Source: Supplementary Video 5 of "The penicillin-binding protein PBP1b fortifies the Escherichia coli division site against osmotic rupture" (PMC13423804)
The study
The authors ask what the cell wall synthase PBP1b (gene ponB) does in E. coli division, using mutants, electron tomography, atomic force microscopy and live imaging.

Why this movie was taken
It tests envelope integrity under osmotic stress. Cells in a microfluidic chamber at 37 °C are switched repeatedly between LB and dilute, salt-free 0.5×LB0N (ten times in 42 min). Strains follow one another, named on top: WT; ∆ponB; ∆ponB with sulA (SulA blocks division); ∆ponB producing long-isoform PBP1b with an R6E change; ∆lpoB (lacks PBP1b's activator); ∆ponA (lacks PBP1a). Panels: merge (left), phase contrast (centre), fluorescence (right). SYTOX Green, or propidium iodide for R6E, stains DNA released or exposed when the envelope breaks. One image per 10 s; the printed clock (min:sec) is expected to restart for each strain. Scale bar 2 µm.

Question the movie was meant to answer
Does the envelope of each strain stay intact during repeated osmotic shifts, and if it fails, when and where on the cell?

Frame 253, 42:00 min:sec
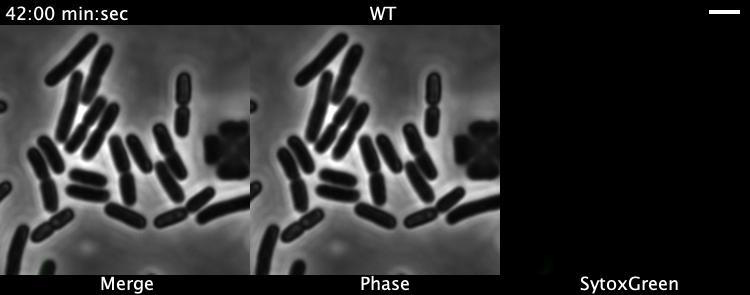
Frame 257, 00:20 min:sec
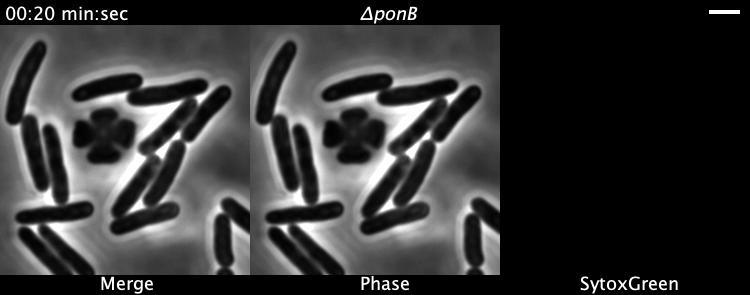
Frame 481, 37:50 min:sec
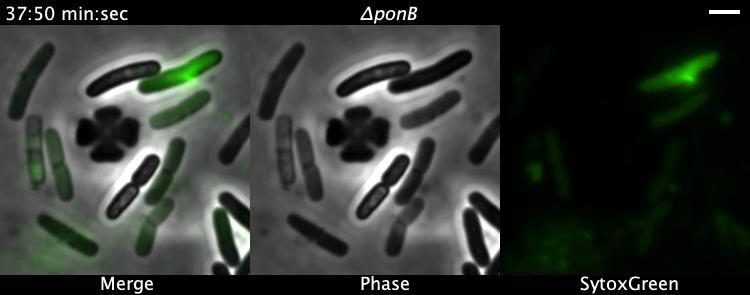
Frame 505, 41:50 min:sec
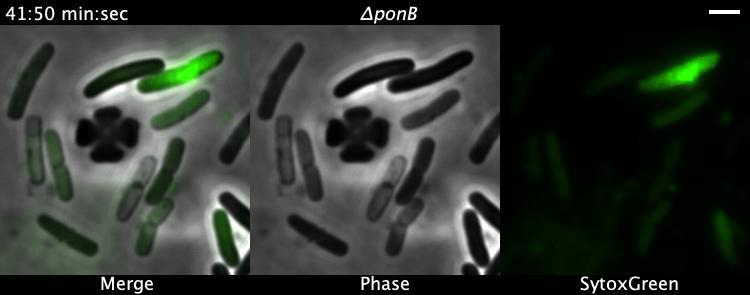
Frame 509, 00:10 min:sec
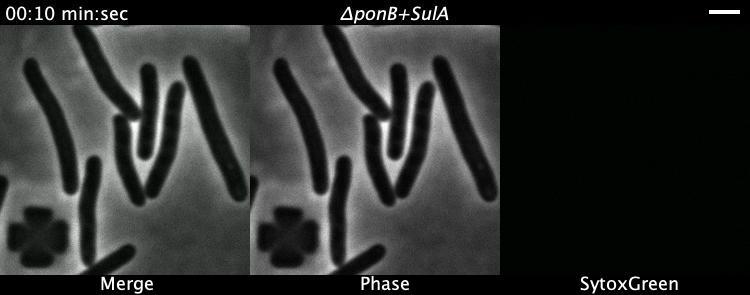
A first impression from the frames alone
Sister halves differ in density before the burst, so the cytoplasm may already be partitioned when the septum fails. In LB at 37:50 the lower half of the constricted pair has a pale, bright core while the upper half stays dark. At 33:20 the two halves of the rod below it also differ in paleness. Halves sharing one cytoplasm should have the same osmotic state. The inner membrane was probably already closed at the septum, so near-simultaneous emptying would need a breach in the shared septal wall that exposes both new poles. This weakens my earlier alternative of shared cytoplasm and places failure late, around cell separation. The wild-type pair shows a milder difference and survives, so asymmetry alone is not lethal.

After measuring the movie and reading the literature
Unequal halves before bursting: cause unresolved
Two dividing bacteria lacking PBP1b had unequally bright halves before they burst, but one undivided cell was just as uneven and half of the constricted cells were not clearly uneven, so the picture cannot tell whether the halves were already sealed from each other.

The decisive test, whether cytoplasm still exchanges between the halves, cannot be run on this movie. What follows is therefore about what phase brightness can and cannot show.

The first reader saw that two constricted ∆ponB cells had unequally pale halves before bursting. This is real in 2 of 2 cells. In LB, pair A's lower half is 1.6 times as bright as its upper at frames 475-481, and B's right half 1.5 times its left at 430. A surviving wild-type pair has a similar ratio.

Is such unevenness a mark of separate cytoplasms? Across six strains, a half-to-half ratio of at least 1.35 occurs in 5 of 10 constricted cells, 11 of 32 intermediate ones and 2 of 23 unconstricted ones. Unevenness is thus commoner in constricted cells (p=0.016; 0.038 without a cell touching a pillar; 0.073 under the stricter criterion). That counts against calling it a mere artefact. It may reflect closed compartments, but segregated nucleoids, which have a low refractive index, could give the same trend. It is neither necessary nor sufficient: one undivided ∆ponB rod has a ratio of 2.18 in all 15 of its frames, and 5 of 10 constricted cells fall below the threshold.

Surroundings matter too, in one cell. In low-osmolarity medium A's upper half was paler in 5 of 5 sampled frames before touching cell C lysed, and its lower half in 7 of 7 afterwards. Halo is my inference. In LB the half-average sign did not flip. A's brightness roughly doubled after neighbour B lysed, while the more distant rod rose less.

Lengths give little help. The halves stretched similarly on downshift: in 4 of 6 comparisons the interval includes zero, but A's last cycle, and marginally one of B's, favour a 2-3% difference.

Other evidence leans towards partition: A's brightness steps at the septum, where the undivided rod ramps, and both A and B stayed unequal as ghosts, A with a dark septal cap. Yet E. coli damaged by hypo-osmotic shock may stay phase dark or become ghosts. Both halves emptying within 30 s fits one shared lumen or two opened poles. A was already uneven 22 minutes before its burst, so the unevenness does not date the failure.

The paper scores mostly septal lysis in ∆ponB, but does not report half-cell density in the passages and figures examined. So the observation stands, while late failure of a sealed septum is possible and unproven.

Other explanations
1. Cytoplasms already sealed and differing in solute or biomass (~30% as a main cause in A or B). For: enrichment with constriction; step at A's septum; both lysed pairs stay unequal as ghosts, 2 of 2 clearly measured; small unequal strain in A cycle 3; almost closed septa exist in the ∆ponB tomogram gallery, in other cells. Against: the undivided rod; mostly equal strain (4 of 6 CIs include zero), although strain is insensitive.
2. Shared cytoplasm, unequal segregated nucleoids: part of the best explanation; explains the enrichment without closure; no DNA label in live cells to test it.
3. Tilt alone (~10%): B's right half ramps 0.6 to 1.2 towards its pole; A is a step. No z-stack.
4. Near-simultaneous emptying requires a breach in the shared wall: not decidable. A and B (2 of 2) lose density in both halves within one 30-s step, as one shared lumen would.

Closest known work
Nearest: PMC13423804 (opened), same cells; reports septal lysis of ∆ponB. Left as new: only the description of uneven halves, without a tested cause.
PMC11205073 (opened): nucleoid has lower refractive index and is visible by phase contrast; same optical effect, no septal lysis.
PMC3869158 (opened): hypo-osmotically shocked E. coli may leak GFP and stay phase dark, or become ghosts; different strain (channel mutants), septa not treated in passages read.
PMC8418109 (opened): whole-cell length change, plasmolysis and division after hyperosmotic shock; halves not compared in passages read.
PMC9111525 (opened): PBP1b-LpoB and Tol-Pal in integrity during division and elongation; no compartment timing in passages read.
PMC9426451 (opened): septal closure speed; no compartment-closure passage found.
FRAP work on the order of cytoplasm and periplasm closure is a memory, not found in checks.

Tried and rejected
My first verdict, that the asymmetry is an optical artefact, is withdrawn: the cell count shows enrichment with constriction. Frame-pooled difference against depth was replaced by the per-cell count; some physical cells may still enter as more than one track, and cells within a field are not fully independent. Pooled halo correlation is weak and non-independent. Single discs in A disagree with half averages at 448-457 (0.27 upper, 0.23 lower; a check, against lower paler), because cores are patchy; half averages were preferred for LB. Automatic strain elsewhere is unreliable. Discs in D were misplaced. Lysis order at 10 s could not be tested.

